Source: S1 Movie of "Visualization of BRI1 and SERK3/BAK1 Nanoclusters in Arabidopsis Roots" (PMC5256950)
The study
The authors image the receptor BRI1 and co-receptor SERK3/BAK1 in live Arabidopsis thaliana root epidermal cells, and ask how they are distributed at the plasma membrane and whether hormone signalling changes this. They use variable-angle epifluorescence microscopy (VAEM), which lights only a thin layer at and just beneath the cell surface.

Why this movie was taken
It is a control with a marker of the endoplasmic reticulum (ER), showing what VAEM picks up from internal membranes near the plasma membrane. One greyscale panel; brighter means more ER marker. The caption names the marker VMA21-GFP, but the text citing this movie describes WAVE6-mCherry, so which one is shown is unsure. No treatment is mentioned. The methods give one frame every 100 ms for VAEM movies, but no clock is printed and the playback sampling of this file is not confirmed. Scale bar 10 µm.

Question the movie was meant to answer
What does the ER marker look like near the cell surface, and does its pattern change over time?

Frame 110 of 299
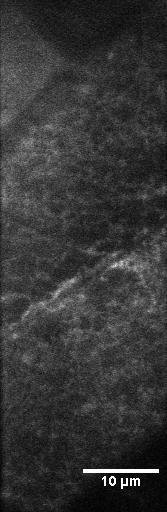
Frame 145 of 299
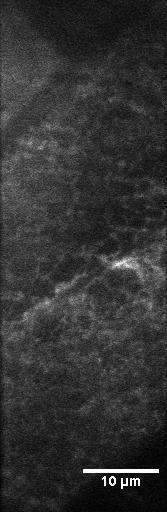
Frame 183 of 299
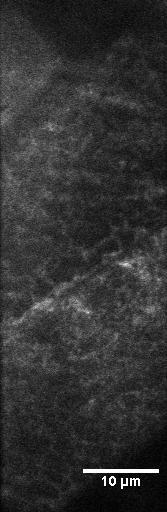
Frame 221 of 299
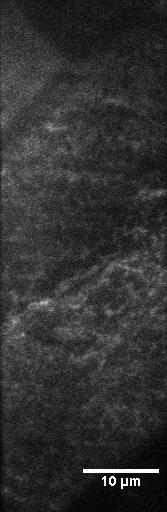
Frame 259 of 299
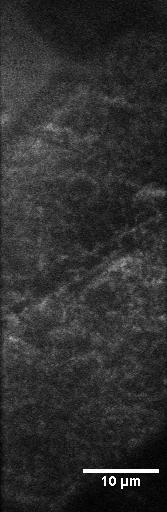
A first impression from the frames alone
ER membrane gathers repeatedly at one site after dispersing. Seen: a bright patch builds to a peak near frame 145, spreads by about frame 171, is compact again at frames 183-188, is nearly gone at frame 196, and is bright again at frames 247-256. All three peaks lie within roughly 1-2 µm of each other. Known: plant cortical ER interconverts cisternae and tubules using actin-myosin, and ER-plasma membrane contact sites can hold some points. Inference: the site seems to have a memory that outlasts the membrane on it, such as an actin junction, a contact site or an organelle edge. The spacing is irregular, so this is recurrence and not an established oscillation.

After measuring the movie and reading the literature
Plant ER pools twice at one spot
In one plant root cell, a bright patch of ER membrane built up, thinned out and built up again within about 2 µm of the same place at the cell edge; this is real, but with two events at one site in one cell it cannot be told whether the place itself holds a "memory".

What is missing comes first. The proposed memory needs a z-stack, an actin or contact-site marker, and more ER cells. None exists here. What follows is 2 episodes at 1 site in 1 cell.

The bright patch is real. It sits on the edge of the lower cell, beside the dark lane between cells. Relative to the rest of that cell the site starts unremarkable, climbs to 2.6-3.2 near frame 145, falls to about 1.4 by frame 200, and climbs to 2.2-2.4 near frame 278. It does not follow whole-field brightness, sharpness or drift, and no frames repeat.

The first description needs three corrections. The "return" at 183-188 is a shoulder, a small piece left behind when the main mass slid away. The second episode peaks later than stated. At frame 196 the site is thinned, not empty.

Is the site special? In timing, no: surrogates with the same smoothness give two or more strong rises in 68% of runs. In place, mildly yes, which counts against a purely ordinary reading. The two strongest of 64 transient peaks in the lower cell lie 2.2 µm apart, and chance for the second to land so near is 3.8% over the cell, or 16% if only the rim is eligible. That is one pair chosen after looking. Weaker rebuilding is common: 15 of 23 windows in the lower cell show two or more transient peaks. Double rises are absent in 5 of 5 receptor movies, which label another membrane and so cannot act as repeats.

Nor is "gathering" settled. In the first episode the surroundings do not dim to match; in the second the outer rings do dim. Vertical movement or supply from farther away cannot be separated from lateral flow.

My preferred reading, at even odds, is that streaming and remodelling ER is squeezed between the side wall and a lasting dark mesh and pools at the top of the arch. The mesh and the sliding are seen; the cause is inferred. A steady flow direction is not supported, since the patch moves right in five of six intervals and left in one. An anchor remains possible.

The paper says only that the ER is mobile and dynamic; its one ER image is a 40-frame combination, and the other figures opened show no ER. The nearest paper already describes lasting nodes that tubules or cisternae may visit transiently; another judged its persistent elements static, not recurrent. What is left as new is one patch that pooled twice in one cell. Low interest.

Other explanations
1) Vertical movement into the lit layer, or supply from outside the region. FOR: from frame 70 to 145 the core (<12 px) rises 1.33 to 2.61 and the 12-24 px ring 1.03 to 1.41 (normalised), while 24-40 px falls only 1.25 to 1.22 and 40-60 px 1.24 to 1.20; raw total within 60 px rises 199.6 to 213.7. AGAINST: the patch slides and reshapes, so it is not only a fixed sheet moving up and down; and in the second episode (frames 200 to 278) the outer rings do fall (1.21 to 1.15, 1.14 to 0.99), which would fit lateral gathering or faster local fading. Not separable without z. 0.25.
2) A lasting anchor, contact site or actin junction (the first reader's idea). FOR: the two strongest peaks lie 2.2 µm apart; anchors are known. AGAINST: the patch is micrometres wide and wanders, two events only, no marker. 0.2.
3) Edge of a hidden organelle or vacuole bulge: fits the lasting dark mesh, not identifiable, overlaps with the preferred reading.
4) Whole-field focus, drift, bleaching or splicing: excluded as the cause. Under 0.05.

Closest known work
NEAREST: PMC6395764 (opened in passages). Plant ER has static anchors such as ER-plasma membrane contact sites, and its method finds nodes persistent over longer periods "that might transiently be associated with tubules or cisternae moving across the anchor points". Same: a lasting place with transient membrane. Left as new: only that one micrometre-sized patch pooled twice within about 2 µm of one place in one root cell.
PMC4033215 (opened in passages): cisternal expansion and diminution in tobacco leaf; its measure cannot tell static from "temporally episodic events", but its movies showed elements "consistently static rather than being due to events which reoccur". Nearest contrast.
PMC5216105 (opened in passages): static nodes and anchor sites.
PMC7094074 (opened in passages): remodelling around fixed nodes.
PMC5100027 (SYT1, VAP27 contact sites; search opening only): not opened.

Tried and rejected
Whole-field focus, fading, drift, repeated frames: do not explain it. Three peaks: rejected, the middle one is a shoulder. My earlier statement that the patch slides the same way in both episodes: withdrawn, it reverses in frames 171-193. My earlier statement that recurrence is unexceptional: kept for timing only; the place test is mildly in the site's favour. Lateral gathering: not shown in episode 1, possible in episode 2. Alternation with the bright spot at the arch's left foot: r = -0.11, no support. Coarse block scan by peak prominence found no double peak even in S1: it misses the visible second peak, so its null does not count; rise counting replaced it. Single 30% rises do occur in receptor movies (0 to 188 blocks per movie at 299 frames), and S2 reaches a larger single-block range over 500 frames than S1 (1.49 against 1.27), so only double rises differ.

